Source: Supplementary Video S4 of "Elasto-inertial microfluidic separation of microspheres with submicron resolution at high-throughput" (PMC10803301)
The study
The authors examine how small particles move sideways in a microchannel where a Newtonian fluid flows beside a viscoelastic one (100 ppm polyethylene oxide, PEO). They relate particle behaviour to flow rates and particle size, mainly using polystyrene microspheres.

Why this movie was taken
It is the test with biological samples. Human donor platelets (on average about 2.4 by 1.8 µm) and cultured E. coli (about 2.1 by 0.7 µm), diluted in PBS, enter as the sample fluid along both side walls; cell-free PEO in PBS enters as the central sheath. The view is the downstream end: a 20 µm wide, 50 µm high channel (left) widens into three branches, one centre outlet and two side outlets. Single greyscale panel. Platelets were dyed with Alexa Fluor 568, but no colour is visible here. Printed: sample flow Qn = 10 µL/min, sheath flow Qve = 50 µL/min, 100 µm scale bar, '−50× speed' (presumably slowed 50-fold), and fixed arrows labelled Platelet and E. coli. No clock.

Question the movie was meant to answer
What paths do platelets and E. coli take through the widening channel, and which outlets do they enter?

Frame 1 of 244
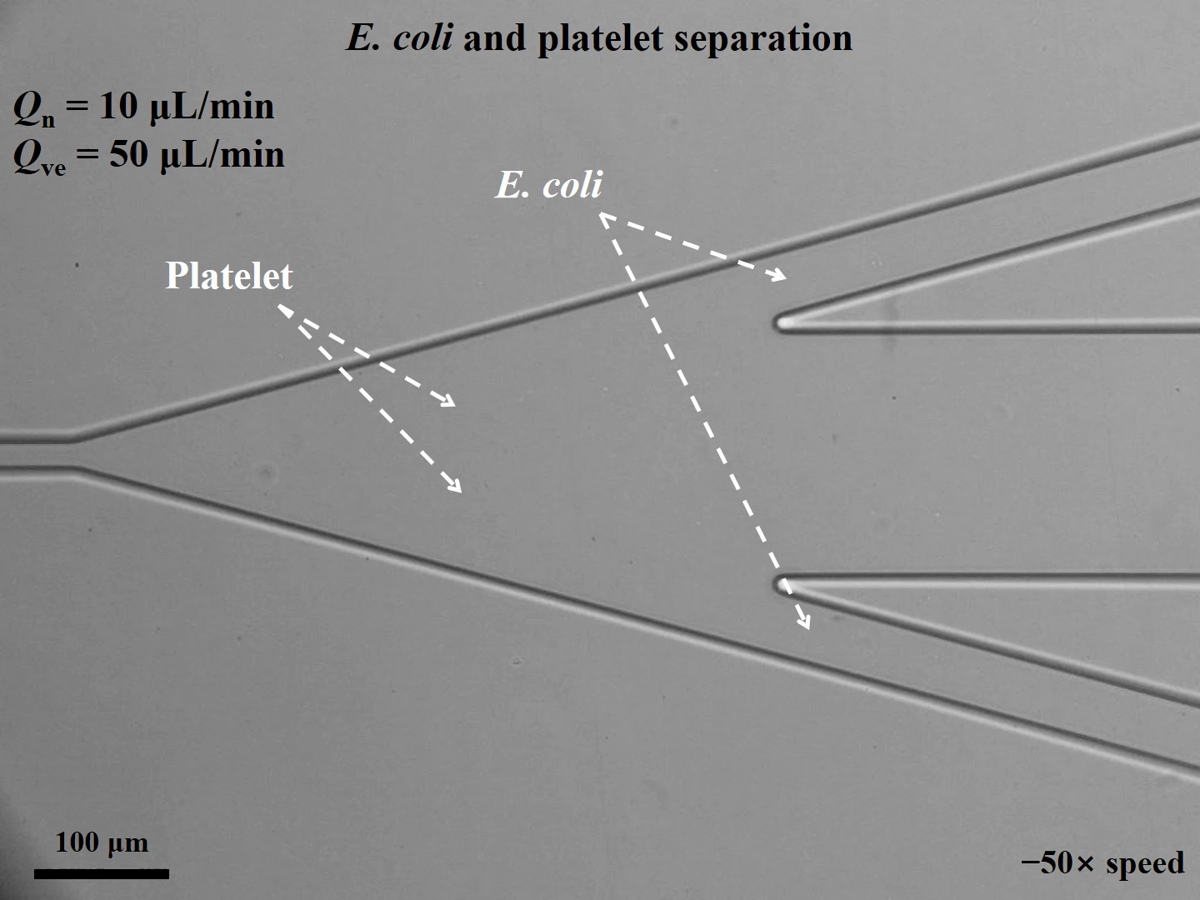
Human platelets and E. coli are being sorted by the flow carrying them. Both enter in PBS along the side walls, flanking a cell-free core of dilute PEO, whose long, flexible polymers stretch under shear. In similar co-flows, the stretched polymers build up uneven elastic stress that pushes particles sideways, and inertial lift also drives them off the walls. Both effects grow steeply with particle size, and this layout has been used before to part bacteria from platelets [PMC8433399]. The discoid platelet is only slightly longer than the rod-shaped bacterium, but much thicker and several times larger in volume. Platelets should therefore cross into the PEO core, while E. coli should stay in the PBS near the walls.

Swimming cannot matter here: if the stated rates are totals, the mean speed in the narrow channel is about 1 m/s, against tens of micrometres per second for a motile E. coli. Most sideways migration should be finished upstream; the widening slows the flow and spreads the streamlines, turning small offsets into a choice between centre and side outlets.

Several tiny bright specks are candidates for cells. They lie on both sides of the midline in the widening and centre outlet, and a close pair sits in the upper side outlet. The narrow channel shows none. One frame cannot show that they move or which cell each is, and the arrows are fixed labels.

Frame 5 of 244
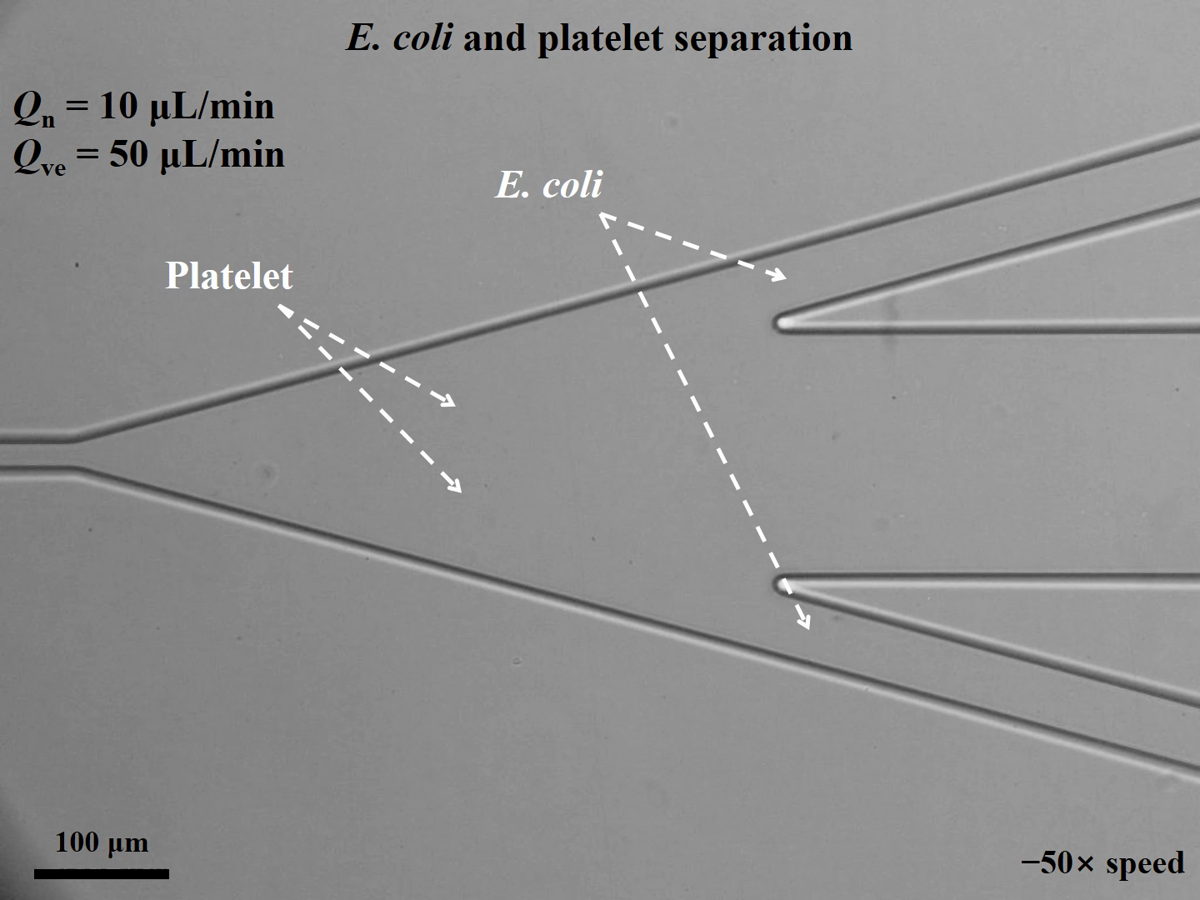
Cells are now visibly carried into the outlets. In both files beside the midline the bright specks shift about 150 µm downstream, as suspended cells would: at least one in each file passes the divider tips into the centre outlet, where the layout predicts platelets. The close pair in the upper side outlet also moves on, by about 100 µm along its branch, where bacteria are expected. Size and shape are not resolved, so identity rests on the path alone.

The picture is renewed only about every third frame, so a cell appears to jump and is easily missed. At the stated rates, fluid needs on average about 4 ms to cross the widening. If the 50-fold slowing applies to playback near 25 frames per second, that is about five frames, or two pictures, and a jump of 150 µm means roughly 65 mm/s, close to the mean flow expected at the dividers.

The faint round spot just past the narrow channel stays in place, so it is not a cell being carried by the flow.

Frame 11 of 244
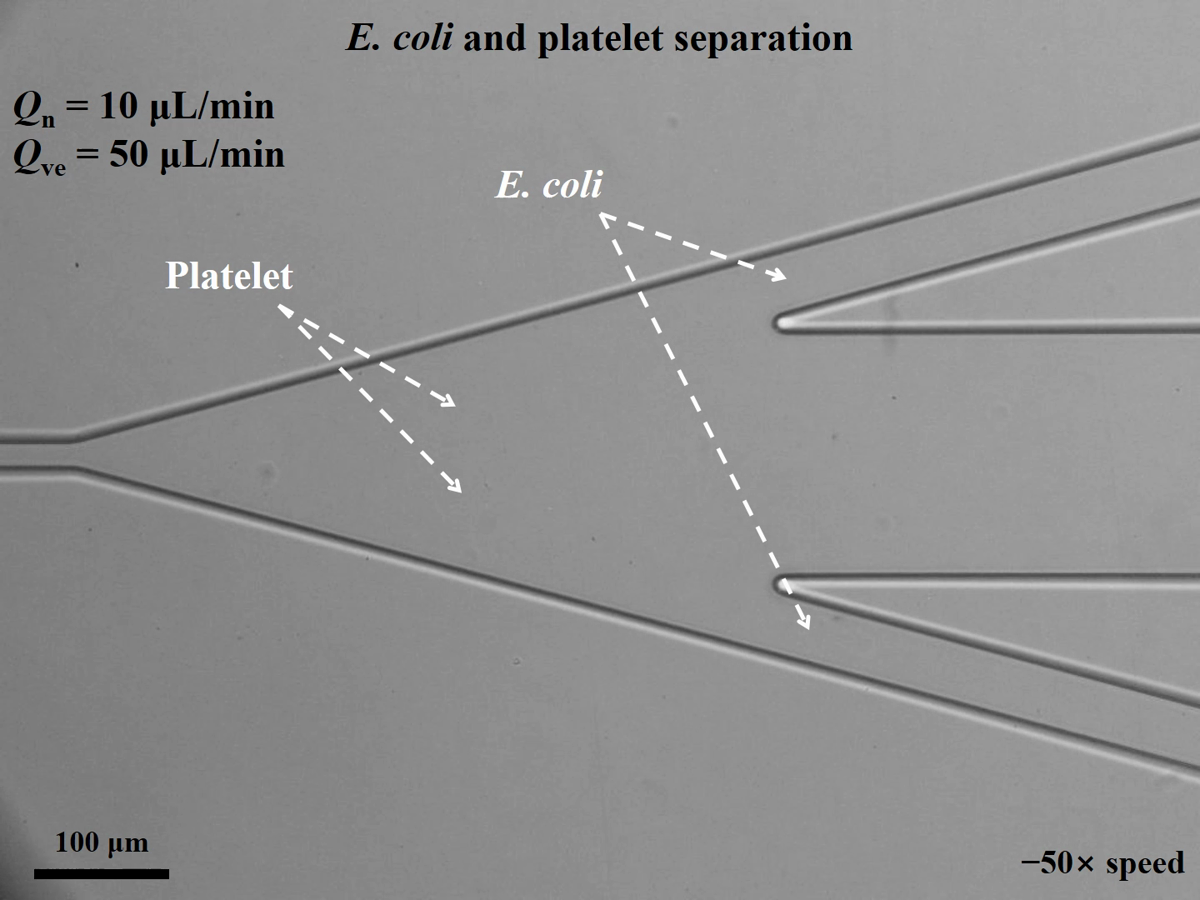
Cells continue along separate routes. Three specks in the centre outlet, two in the upper file and one in the lower, advance by another 150–160 µm per new picture without drifting toward the midline or the dividers. The close pair in the upper side outlet keeps pace with its own slower branch, moving about another 100 µm. The two routes are those expected for platelets and E. coli, although neither cell type can be recognised by shape. Cells that travel only micrometres apart could be attached or merely neighbours.

The faint marks in the centre outlet, and the one at the mouth of the lower side outlet close to the E. coli arrow, hold their positions throughout, so they are not suspended cells.

If the earlier timing estimate holds, about 5 ms has passed, long enough for the fluid in the widening to be replaced roughly once. No new material appears on the divider tips or walls, so there is no visible sign of platelets sticking, although so short an interval is a weak test of adhesion.

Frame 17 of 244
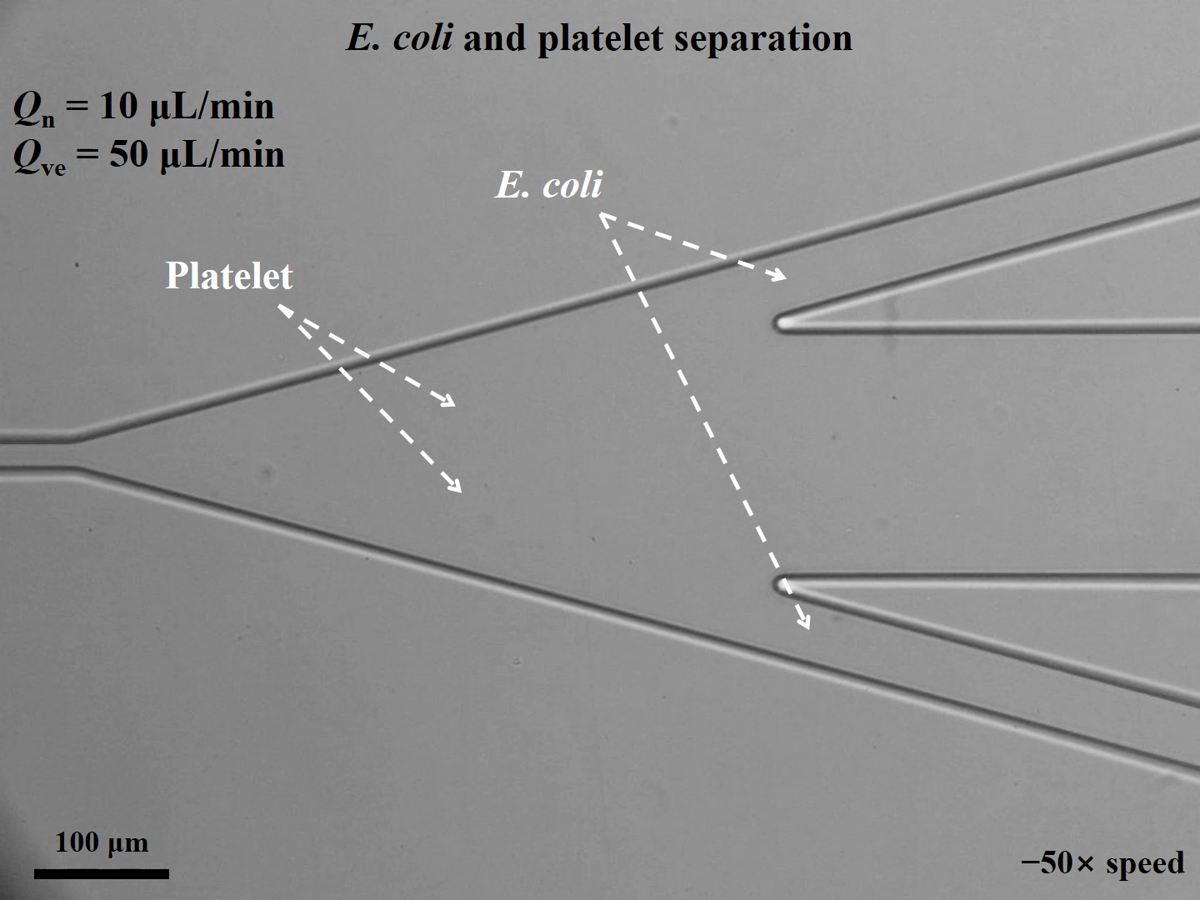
Two cells on the lower platelet path enter the centre outlet. The clearer one travels about 150 µm per new picture from the middle of the widening past the divider tip, and is the bright speck in the centre outlet in the latest frame; the other follows the same line behind it. Both stay well clear of the lower divider, so they have left the fluid bound for the side outlet, as platelets should. No cell can be followed confidently into a side outlet in this interval.

Speed does not smear these cells. They appear as compact spots about 3–4 µm across, no longer along the flow than across it, so the exposure probably lasted only tens of microseconds. Poor visibility therefore comes mainly from their small size and weak contrast, which should disadvantage the thin E. coli most. The spots are too close to the resolution limit to tell a platelet from a bacterium by shape.

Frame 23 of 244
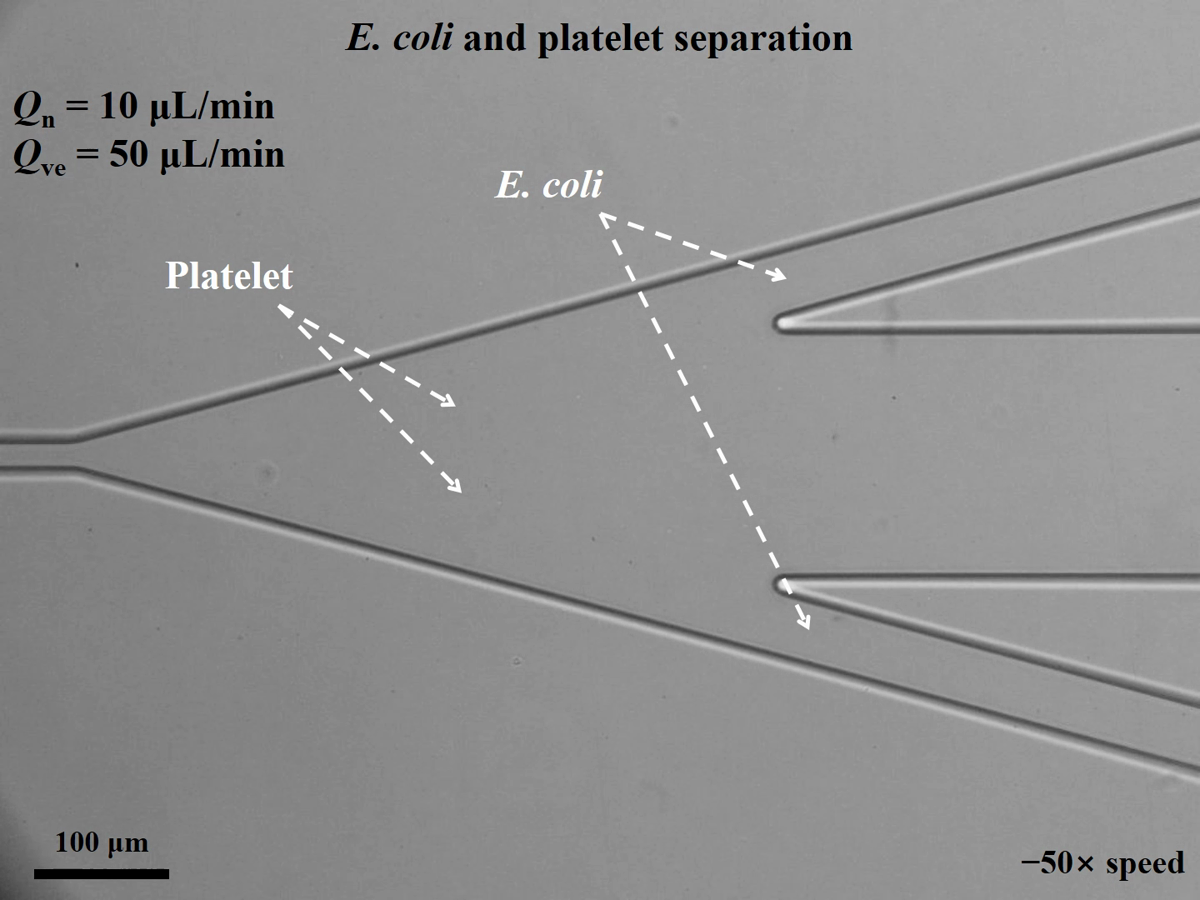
Cells keep arriving in both files and crossing toward the centre outlet. At least three in the upper file and four in the lower move downstream in this interval, some passing the divider tips, so cells from both PBS streams are reaching the core rather than those from one wall only. This fits platelets; no cell is followed into a side outlet here. The round spot just past the narrow channel stays put, as before.

The flow rates suggest how little migration sorting needs. If 10 and 50 µL/min are totals shared evenly between the sides, each PBS layer in the 20 µm channel is probably only about 3–4 µm wide, since fluid near walls moves slowly. The study's own bead test at these rates implies about 3.4 µm. A platelet would occupy much of that layer and need to shift only a few micrometres to enter the PEO core. E. coli would have to shift less than that to stay in PBS.

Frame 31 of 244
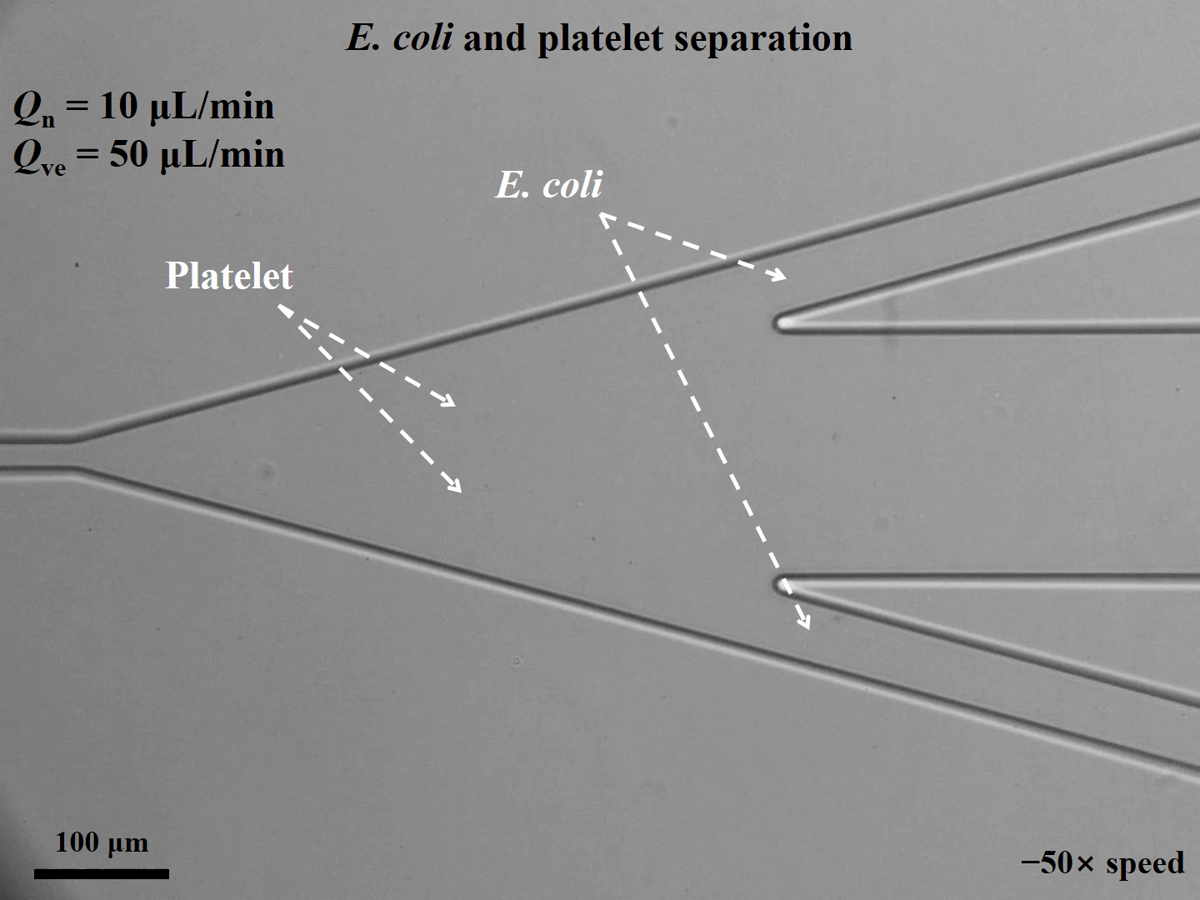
Probable platelets pass into the centre outlet from both files. About five cells cross the divider tips on its inner side in this interval, two from the upper file and three from the lower, and keep their distance from the midline as they go. The round spot just past the narrow channel again holds its place against the flow.

No large platelet clumps are visible, which matters because sorting by size assumes single cells. At about 1 m/s in a 20 µm channel, wall shear stress is probably a few hundred pascals, against a few pascals in healthy arteries. In other work, such stress can activate platelets, changing their shape and making them sticky, but the effect depends on exposure time, which is probably only milliseconds to tens of milliseconds here. Dilution in PBS also makes collisions rarer and thins out the plasma proteins that bridge platelets. Small clumps or shape changes would be missed at this contrast. E. coli, with its stiff wall, should keep its rod shape.

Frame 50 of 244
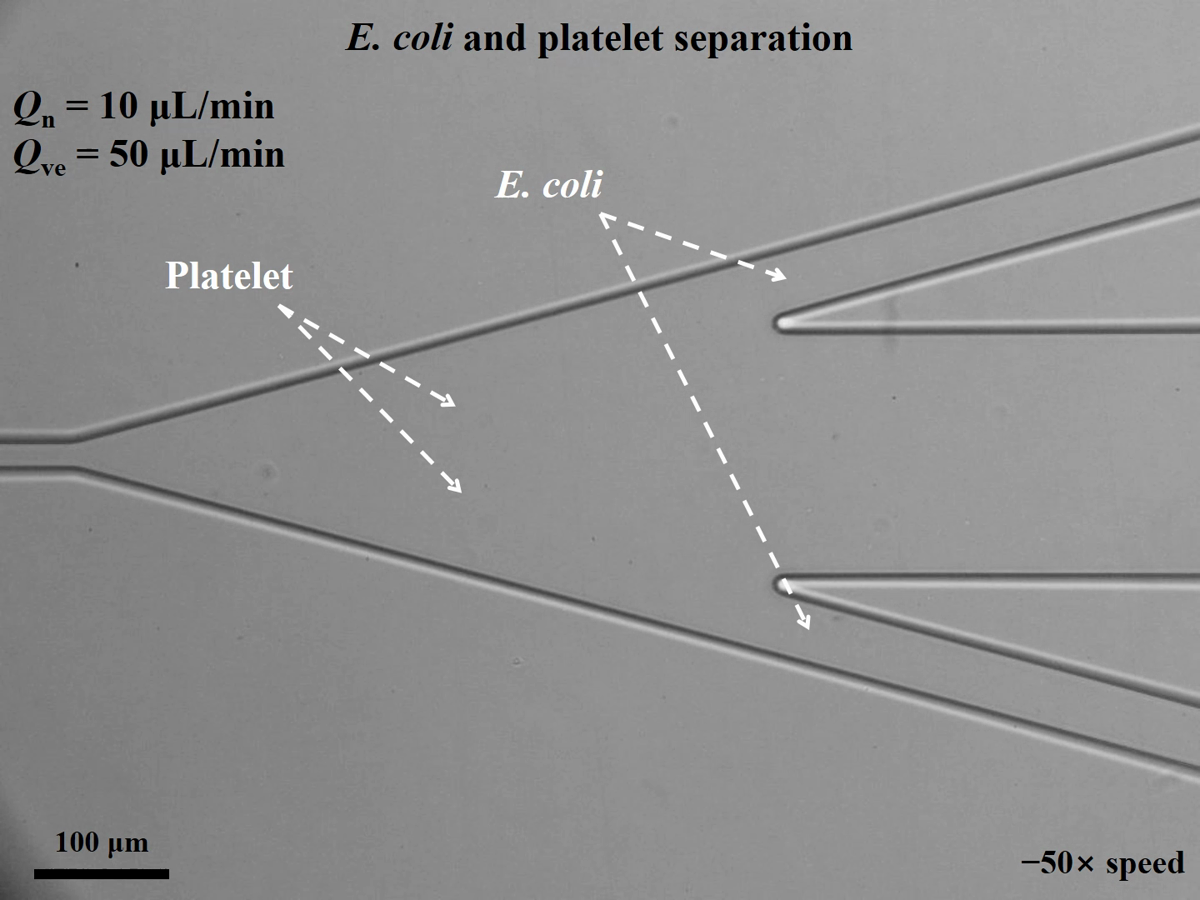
Sorting now shows on a larger sample. About eleven cells enter the centre outlet over this interval, split almost evenly between the two files, while one speck runs along the upper side outlet over three new pictures at roughly 90 µm each. The first group follows the paths predicted for platelets and the second that for E. coli. The side-outlet cell is faint, and neither type is identified by shape. The round spot past the narrow channel stays put, and no new deposit or clump appears on the divider tips.

The count suggests how dilute the sample is. If the earlier timing holds, about 15 ms has passed, enough to bring in about 2.5 nL of sample. Eleven cells in that volume is about four per nanolitre, against 150–400 platelets per nanolitre in normal human blood, so the platelets are probably diluted about a hundredfold or somewhat less. This is a minimum, because only cells clear enough to link across three pictures are counted. E. coli would be easier to miss.

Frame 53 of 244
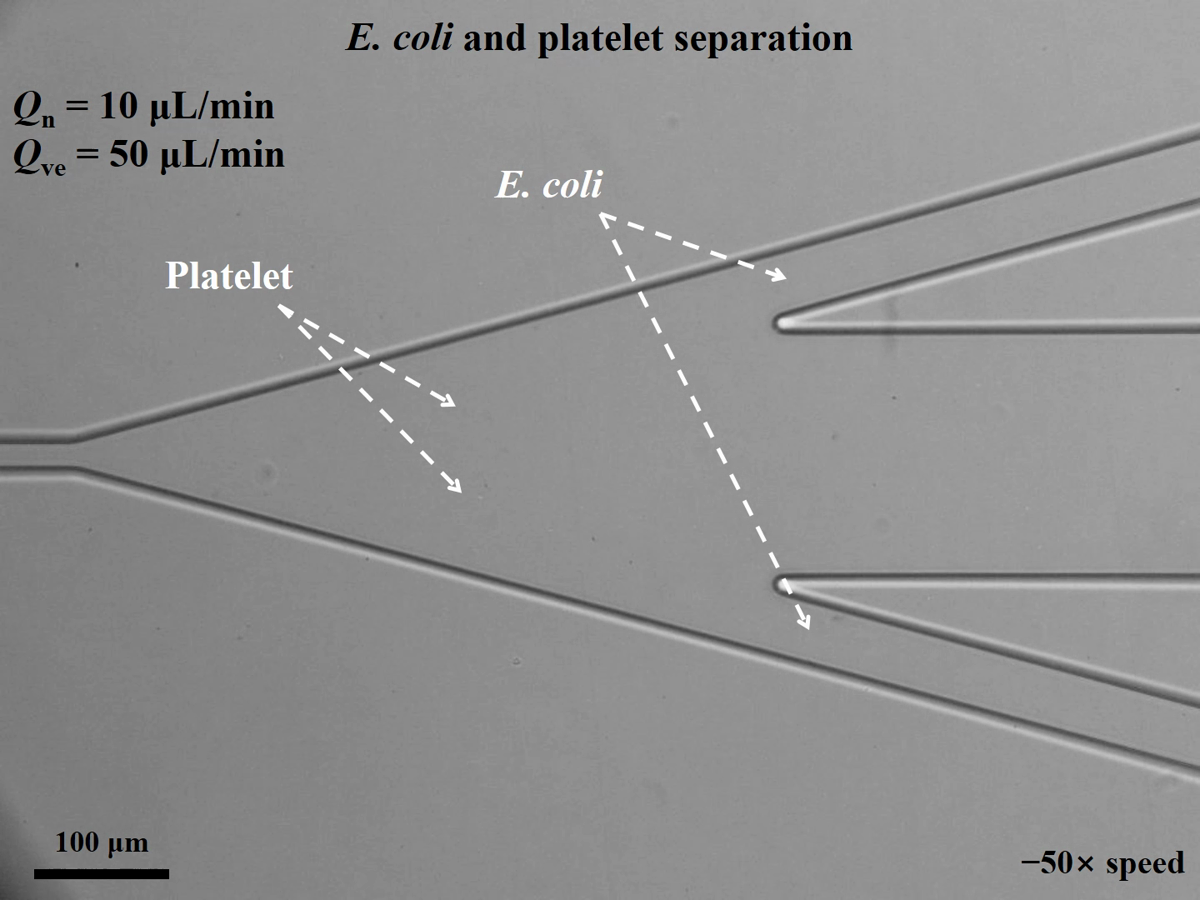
The cells hold their lanes. Across this single new picture at least four or five in the centre outlet move about 155–165 µm downstream while shifting sideways by only a few micrometres, in part with the streamlines as they straighten. A bright speck also lies beside the tip of the lower platelet arrow, in line with the lower file, and is probably the next platelet. The round spot past the narrow channel and the marks in the centre outlet stay fixed.

If the earlier timing holds, only about 2.4 ms has passed, a little over half the average crossing time of the widening. Random motion cannot blur the sorting on that scale: Brownian diffusion would probably shift a platelet or bacterium by only tens of nanometres. Whichever fluid layer a cell occupies on leaving the narrow channel, it should largely keep, unless elastic or inertial forces push it across or it meets another cell. A platelet found in a side outlet would therefore point to incomplete migration upstream more than to random wandering here.

